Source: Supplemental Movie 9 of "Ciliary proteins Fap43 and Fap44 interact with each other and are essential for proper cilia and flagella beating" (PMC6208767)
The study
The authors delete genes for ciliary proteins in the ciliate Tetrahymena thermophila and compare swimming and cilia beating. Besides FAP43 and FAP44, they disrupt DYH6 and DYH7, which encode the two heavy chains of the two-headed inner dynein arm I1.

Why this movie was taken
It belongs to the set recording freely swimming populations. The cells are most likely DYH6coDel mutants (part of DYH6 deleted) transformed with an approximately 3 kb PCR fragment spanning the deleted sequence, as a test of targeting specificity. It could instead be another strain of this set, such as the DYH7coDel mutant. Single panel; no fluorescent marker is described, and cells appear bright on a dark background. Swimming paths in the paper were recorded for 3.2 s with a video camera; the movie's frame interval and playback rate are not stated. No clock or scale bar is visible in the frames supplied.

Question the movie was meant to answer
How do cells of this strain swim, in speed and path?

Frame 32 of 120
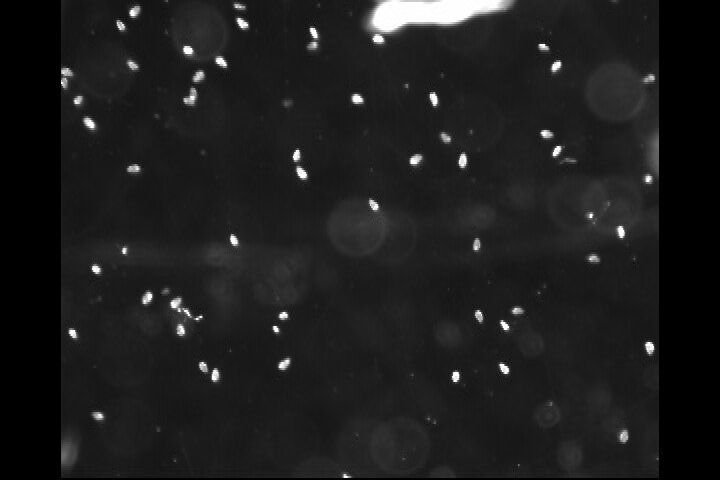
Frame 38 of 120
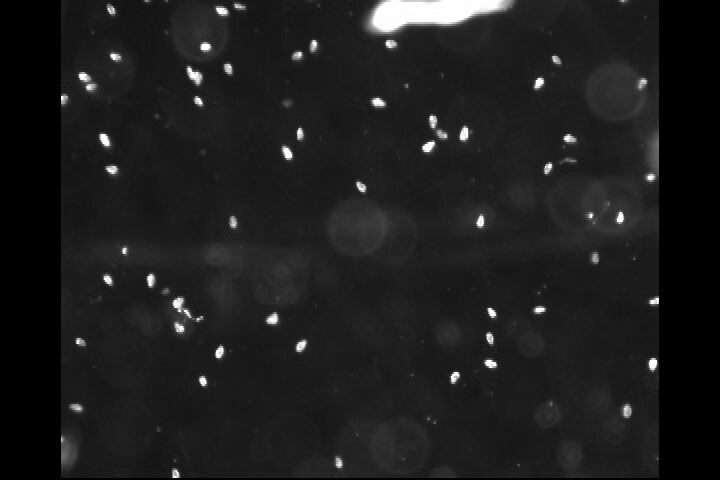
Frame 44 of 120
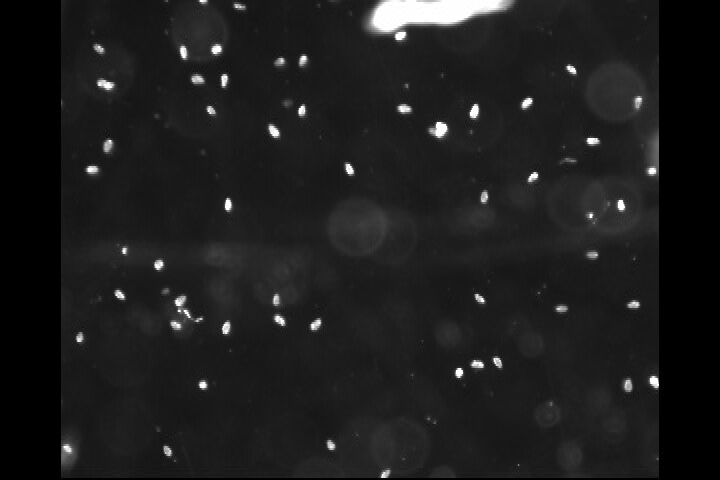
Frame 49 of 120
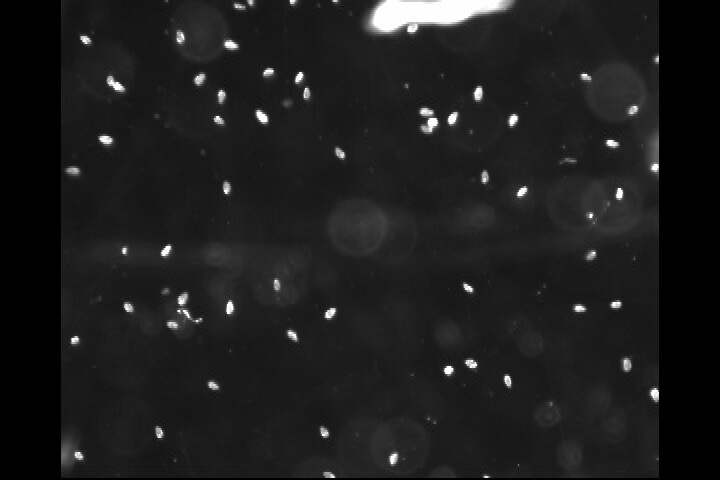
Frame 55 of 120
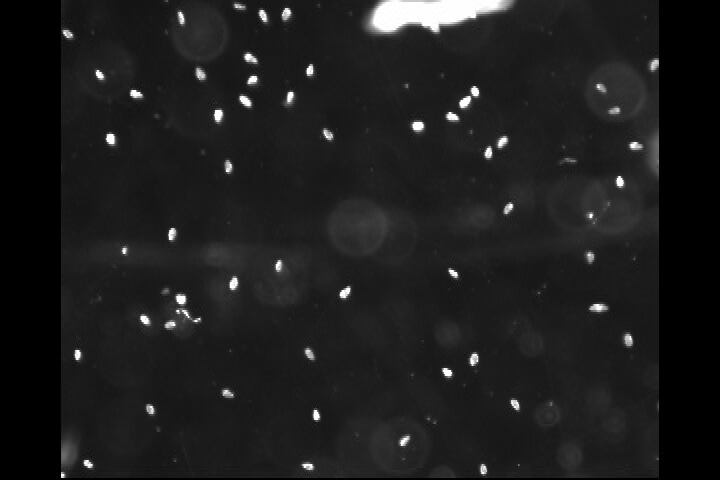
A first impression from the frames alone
A free cell loops in a small area for about 55 frames, then leaves at normal pace. This cell enters travelling down and right, turns near frame 41, and until about frame 94 wanders within a patch roughly one body length wide and two to three tall. It changes direction near frames 41, 52, 66 and 85. It then swims up and right at about a quarter of a length per frame, and turns sharply again near frame 107 toward lower right. A typical swimmer would have covered over ten lengths during the looping period. No debris or neighbour sits there continuously, so a tether is not obvious. The notes do not describe it. Inference: repeated weak avoidance turns, area-restricted local searching, or a wide helix seen nearly end-on. The intervals between turns (about 11-22 frames) are mostly longer than the usual rocking period, which weakens the simple end-on helix.

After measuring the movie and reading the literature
One cell lingers by stopping and turning repeatedly
One swimming Tetrahymena cell stays within about two body lengths for roughly 50 frames because it repeatedly slows and changes direction, stepping backward at one of its four turns, and then swims away; single stop-and-turn events of this kind are common in the movie, and what triggers them was not tested.

First, what counts against the stronger reading: backward motion was resolved in only 1 of this cell's 4 stop-turns and 2 of 29 in the movie. I therefore claim an avoiding reaction for one turn, not for the whole episode.

The lingering is real, in one cell. A gap-free track shows it arriving at 3.7 px/frame, spending frames 40-94 in a patch 12 x 35 px, about two body lengths tall, and leaving at about 4 px/frame. It covers 107 px of path for 3.4 px net, and no other tracked cell comes within 24 px. No debris lies at the turning points.

Speed falls to about 1 px/frame or less near frames 42-51, 66, 82 and 107 and recovers between. Tetrahymena tapers in front, and the taper gives the leading end correctly in 97.7% of five-frame windows. At the first stop the cell steps rear-first for about five frames while its body rotates; 0 of 128 straight control segments show this. The fast legs that follow are front-first. At the other turns the outline is too round to tell. Round outlines are usual at turns (25 of 29 fall below aspect 1.25), which would fit cells tilting or pivoting against glass, but wall contact and trigger were not tested.

A helix seen end-on fits poorly: the usual heading period is near 11 frames (13 tracks), turns here are further apart, winding reverses at frame 107, and median sharpness does not drop, though the single least sharp frame is inside the loop. A special searching state is not needed: random scattering predicts 4.5 cells with two or more turns, four are seen; a cell with four arises in 7.7% of trials.

Residence is not rare: 7 of 46 long motile tracks here, two at debris, and some in each of five other movies. Stop-turns occur in four of those five.

The source passages and Figs 1, 2, 4 and S4 report distances and paths, not turning. Fig. S4G appears to be the same field, labelled DYH6coDel rescue, and its crop leaves this cell out (inference). The nearest paper opened describes T. thermophila between plates turning with or without a reversal. Avoiding reactions can repeat, and Paramecium in thin films meanders locally. Nothing new in kind remains.

A weak lead: turns are more frequent here than in the inferred wild-type movie (0.56 against 0.07 per 100 cell-frames). With one field each and different depth and density, confinement or crowding is likelier than genotype.

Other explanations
1) Passive pivoting or circling at a surface for the whole episode: about 20%. For: same clockwise sense in three turns, round outline at frames 65-80, few resolved reversals in the population. Against: rear-first step at 42-46, stop-and-go speed, opposite sense at 107.
2) Wide helix seen end-on: about 4%. Straight swimmers have a heading period near 11 frames (median, only 13 tracks, upper quartile 19), turns here are 16-26 frames apart, winding reverses. Median edge sharpness in the loop is 0.34 against 0.30 outside, although the single lowest value is in the loop (0.209 against 0.235). Median sharpness is 0.22 in the two other movies measured, where defocused cells are visible.
3) Area-restricted searching as a distinct state: about 3%. Tracks with repeated turns are not in excess; one cell cannot test it fully.
4) Identity swap: under 1%. Tether or debris: under 1%.

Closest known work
Nearest: PMC5832702 (opened, passages). T. thermophila between two plates shows either avoiding reactions (backward, gyration, forward; erratic path) or smooth hydrodynamic turns without reversal. Same species and both turn types; differs in wedge geometry and in not describing one cell staying in a patch.
PMC5497023 (opened, passages): avoiding reactions give random new directions and can repeat in repellent; here no stimulus is known.
PMC4541324 (opened, passages): Paramecium in thin films meanders locally with frequent turns from wall collisions. Same residence pattern, other ciliate.
PMC8531007 (opened, passages): T. thermophila helix pitch 129 um; some cells move randomly only after hitting the cover glass.
PMC3657412 (opened, passages): repellents make cells jerk back and forth or swim in small circles.
PMC3794946 (opened, passages): slow swimming at a water-air interface; no matching path in those passages.
Left as new: only that one cell in this strain did this; no new behaviour.

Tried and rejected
- Avoiding reaction with reversal as the cause of all turns: narrowed, since rear-first motion was resolved in 2 of 29 stop-turns and 1 of this cell's 4.
- Axis continuity alone suggested about 60 frames of rear-first swimming; rejected because skew shows the fast legs are front-first. The front seems to switch ends around frames 52-54 with a short outline; pitch through end-on is inferred.
- Special repeatedly turning cell: tracks with two or more turns not in excess; at least four in one track has probability 7.7%.
- Debris at turn points: none. Axial travel: no loss of median sharpness.
- A check failed on a missing module and gave no result.

